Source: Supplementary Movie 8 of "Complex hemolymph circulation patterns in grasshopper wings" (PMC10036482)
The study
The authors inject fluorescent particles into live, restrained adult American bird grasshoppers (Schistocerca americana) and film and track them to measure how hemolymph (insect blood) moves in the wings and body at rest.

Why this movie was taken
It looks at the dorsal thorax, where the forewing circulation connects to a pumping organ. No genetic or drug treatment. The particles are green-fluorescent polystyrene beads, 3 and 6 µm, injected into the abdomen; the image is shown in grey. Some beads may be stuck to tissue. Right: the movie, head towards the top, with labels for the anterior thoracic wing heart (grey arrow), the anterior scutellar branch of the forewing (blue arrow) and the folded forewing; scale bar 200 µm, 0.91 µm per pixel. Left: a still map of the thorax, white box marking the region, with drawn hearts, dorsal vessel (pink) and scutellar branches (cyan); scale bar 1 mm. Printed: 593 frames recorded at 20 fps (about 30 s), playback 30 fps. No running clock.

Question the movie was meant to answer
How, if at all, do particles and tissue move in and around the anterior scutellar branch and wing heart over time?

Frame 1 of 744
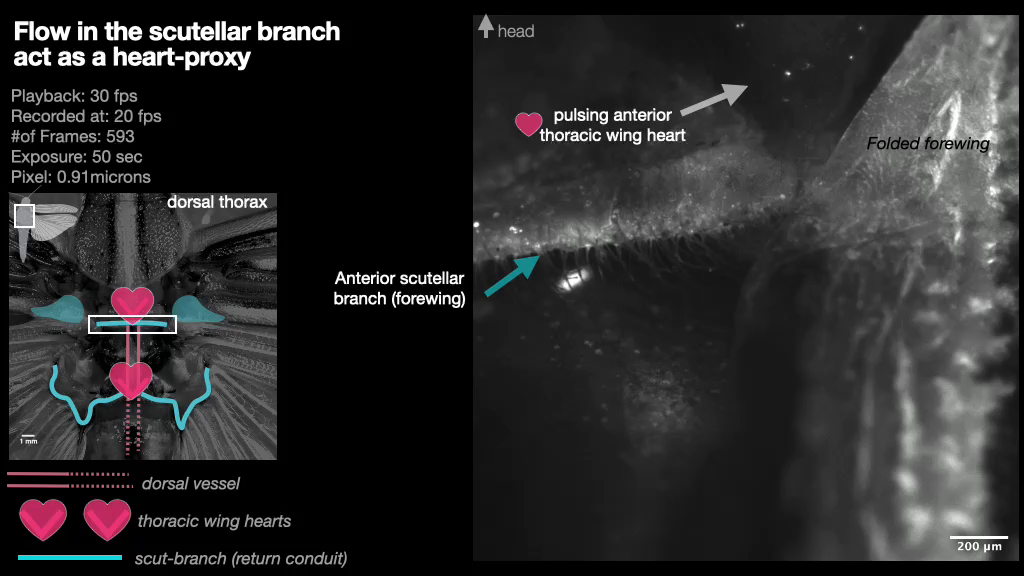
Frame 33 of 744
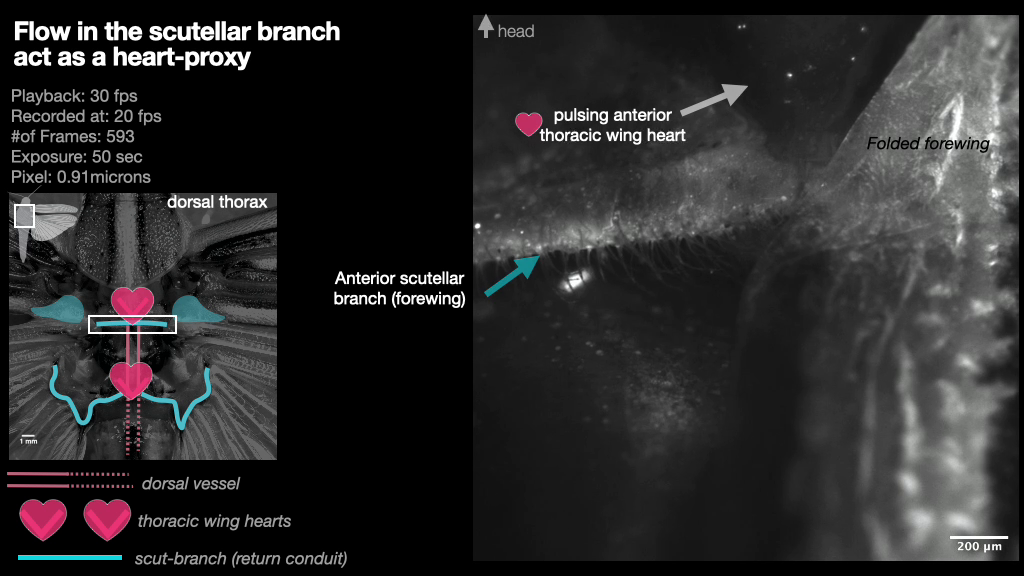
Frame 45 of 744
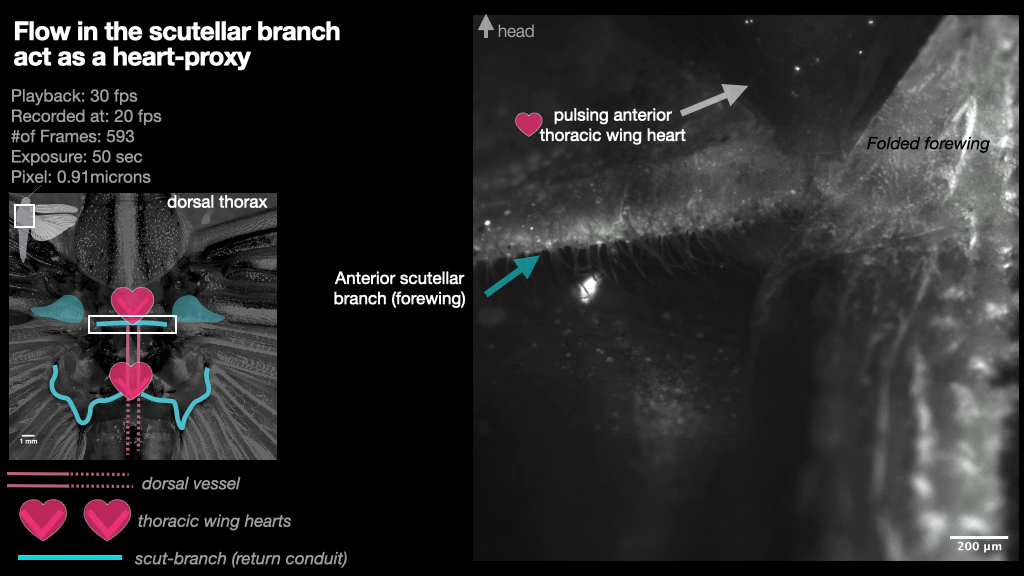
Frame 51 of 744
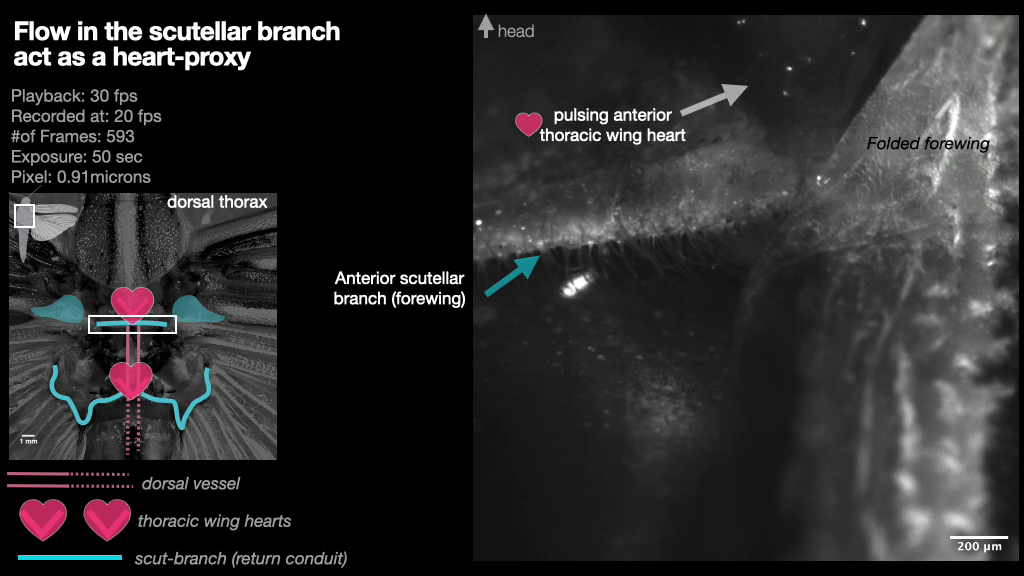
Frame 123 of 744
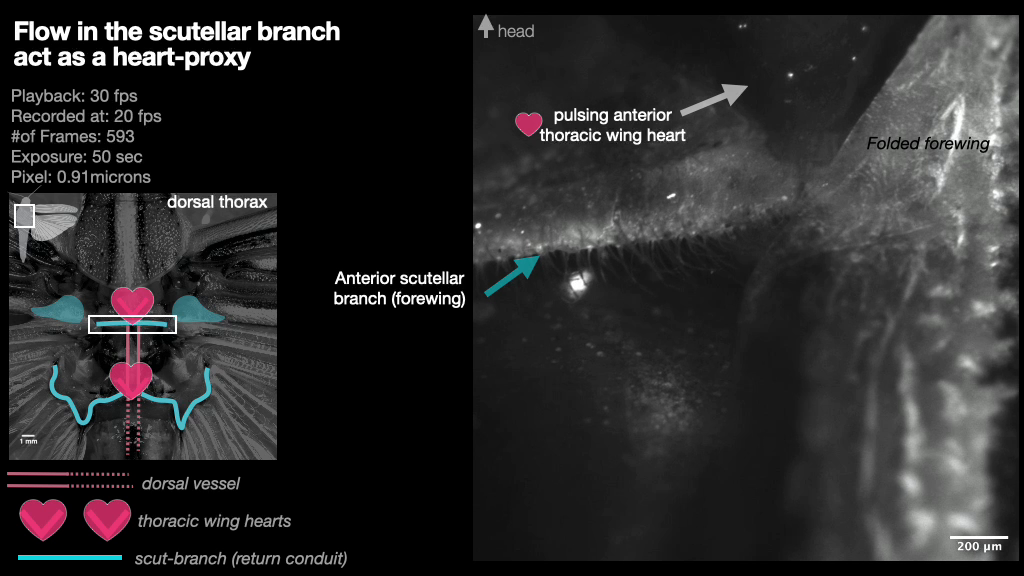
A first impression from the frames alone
Flow between beats is a slow forward creep that never reverses, about ten times slower than the darts. Seen: beads creep at about 0.2-0.4 mm/s between beats and dart at about 3-5 mm/s near beats, always in one direction. The surge at frames 469-483 falls back to creep within about half a second while the tissue is still. Established physics: in a watery channel of order 100-200 µm across (width assumed, not measured) momentum dies within milliseconds, so beads cannot coast through the pause. Inference: something keeps a pressure gradient between beats, such as elastic recoil of the branch or heart wall or steady upstream pressure. A valve or one-way suction may prevent backflow.

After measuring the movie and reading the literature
Grasshopper wing blood creeps forward between darts
In one recording of a vessel draining the grasshopper forewing, tracer beads dart at up to about 5 mm per second and creep forward about ten times slower in between, but this covers only about 3.4 of 30 seconds, and in a second recording of the same vessel beads stall or slip backward instead.

Hemolymph returning from a grasshopper forewing passes through a narrow vessel, the anterior scutellar branch. The first reader saw beads dart near heartbeats and creep forward in between, never backward, and inferred a lasting pressure difference.

What stands against generality comes first. The same branch is visible in Movie 7, and steady creep was not found there. Of 11 tracks, 3 slip backward by 4.7-9.7 pixels, all in the left arm near the midline; the 7 right-arm tracks mostly stall. Some may be stuck beads, and the slipping ones may be moved by the heart itself. The causes proposed (elastic recoil, body pressure, valve) could not be tested: that needs wall or pressure records, or heart arrest.

In Movie 8 the two speeds are real. All 37 of 37 creep steps are forward, median 0.30 mm/s, with or without tissue motion subtracted; darts run at 2.0-4.7 mm/s. Stuck beads jitter about a hundred times less. But these steps come from about eight beads or clumps, covering about 11% of the recording; most pauses are empty. One surge was followed throughout: it fell from 4.7 to 0.85 mm/s within 0.2-0.3 s, then crept on while the tissue was still.

"Near beats" is not supported. Only 2 of 7 darts fall inside one of the seven visible tissue jolts, with no detectable locking (p=0.22), although seven events are few. The jolts move the whole field and may be breathing rather than the pump stroke; that is inference.

The physics is sound where beads were seen. With a lumen near 110 µm, momentum dies in about half a millisecond, so some pressure difference persists. Its source is open. The slowing over about 0.8 s suits elastic recoil, but beads also slow along the same stretch of vessel, so shape may explain it. In a beetle, pressure differences between body parts last about 1.5 s, a fair rival.

The source paper already holds most of this. Fig. 5 gives this branch mean maximum 4.7 and mean median 0.34 mm/s. Fig. 3 labels the trailing edge "continuously moving & pulsatile". Fig. 1b draws a valve at the wing heart. What remains is the time course in this branch, from one recording. In the heart of the same species, hemolymph rested about half the time, with occasional backflow.

Verdict: a real forward creep in one recording, largely expected, with "near beats" unsupported and "never reverses" under-sampled and not repeated.

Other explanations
1. Body pressure or ventilation drives the creep. For: jolts every 3-6 s move the whole field by about 10 px, including tissue below the branch, and could be breathing (inference); in a beetle, abdomen-thorax pressure differences last on average 1.5 s. Against: no pressure or breathing record; different species. About 0.3.

2. Weak continued pumping, e.g. dorsal vessel at 2.1 Hz in the paper. For: track C alternates 0.6 and 0.26 mm/s. Against: A, B and D do not. About 0.15.

3. A valve keeps flow one-way. It would prevent backflow but not by itself drive creep, so it can coexist with 1 or 2. For: Fig. 1b of the source paper draws a valve where return veins meet the wing heart; 37 of 37 steps forward; 0 of 7 right-arm tracks in Movie 7 slip back over 1.5 px. Against: 3 of 4 left-arm tracks slip back. These lie at the midline end and may be beyond the valve or moved by the heart wall, so this does not rule a valve out. About 0.4 that a valve matters here.

4. Tissue drift or registration artefact. Against: same speed with and without subtraction, jitter about 100 times smaller. Under 0.02.

5. Creeping beads are simply in slow near-wall streamlines. Against: the same clump and its trailers pass from dart to creep together. About 0.1, contributor only.

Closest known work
PMC10036482 (source paper, opened) is nearest: it reports both speeds, continuous-plus-pulsatile flow, and draws the valve. Left as new: only the time course, i.e. forward creep between darts in the scutellar branch itself, in one recording, and the lack of visible locking of darts to tissue jolts.
PMC2672055 (opened): heart of the same species by x-ray; forward flow mainly during compressions, occasional backflow, no visible movement about half the time. Different organ; rest rather than creep.
PMC6465363 (opened): beetle; pressure differences of constant direction averaging 1.5 s. A possible driver, no wing vessel.
PMC4094452 (abstract opening only): cricket ovipositor accessory hearts.
Searches 24, 25, 31, 32, 36, 37 gave nothing on creep in a scutellar branch; the index is limited to openly licensed papers, so this is weak evidence of absence.

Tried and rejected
Against my reading or inconclusive: Movie 7 tracking found stall and slip-back instead of creep. Decay in time is confounded with position. Phase test p=0.22, n=7. Boosted search in three bead-free pauses found no further tracks, although the same plot shows the bead at frames 103-123.

Set aside: leftward-moving spot beyond the branch end (x 815-828), which recurs after most jolts and looks like a resident clump moving with wing tissue; I did not prove this. Faint streaks at jolt ends (frames 49, 137, 299) may be recoil blur. Movie 7's pulse period of about 60 frames nearly equals its video keyframe spacing, and compression could make a faint bead appear to stall, so stalls there are weaker evidence than the smooth backward drift. Whether flow in Movie 8 runs toward the midline was not settled.

Corrected from my first version: the surge falls within 0.2-0.3 s, not 0.4 s; the valve is drawn in Fig. 1b, which I had not opened; Movie 7 is mixed between arms.

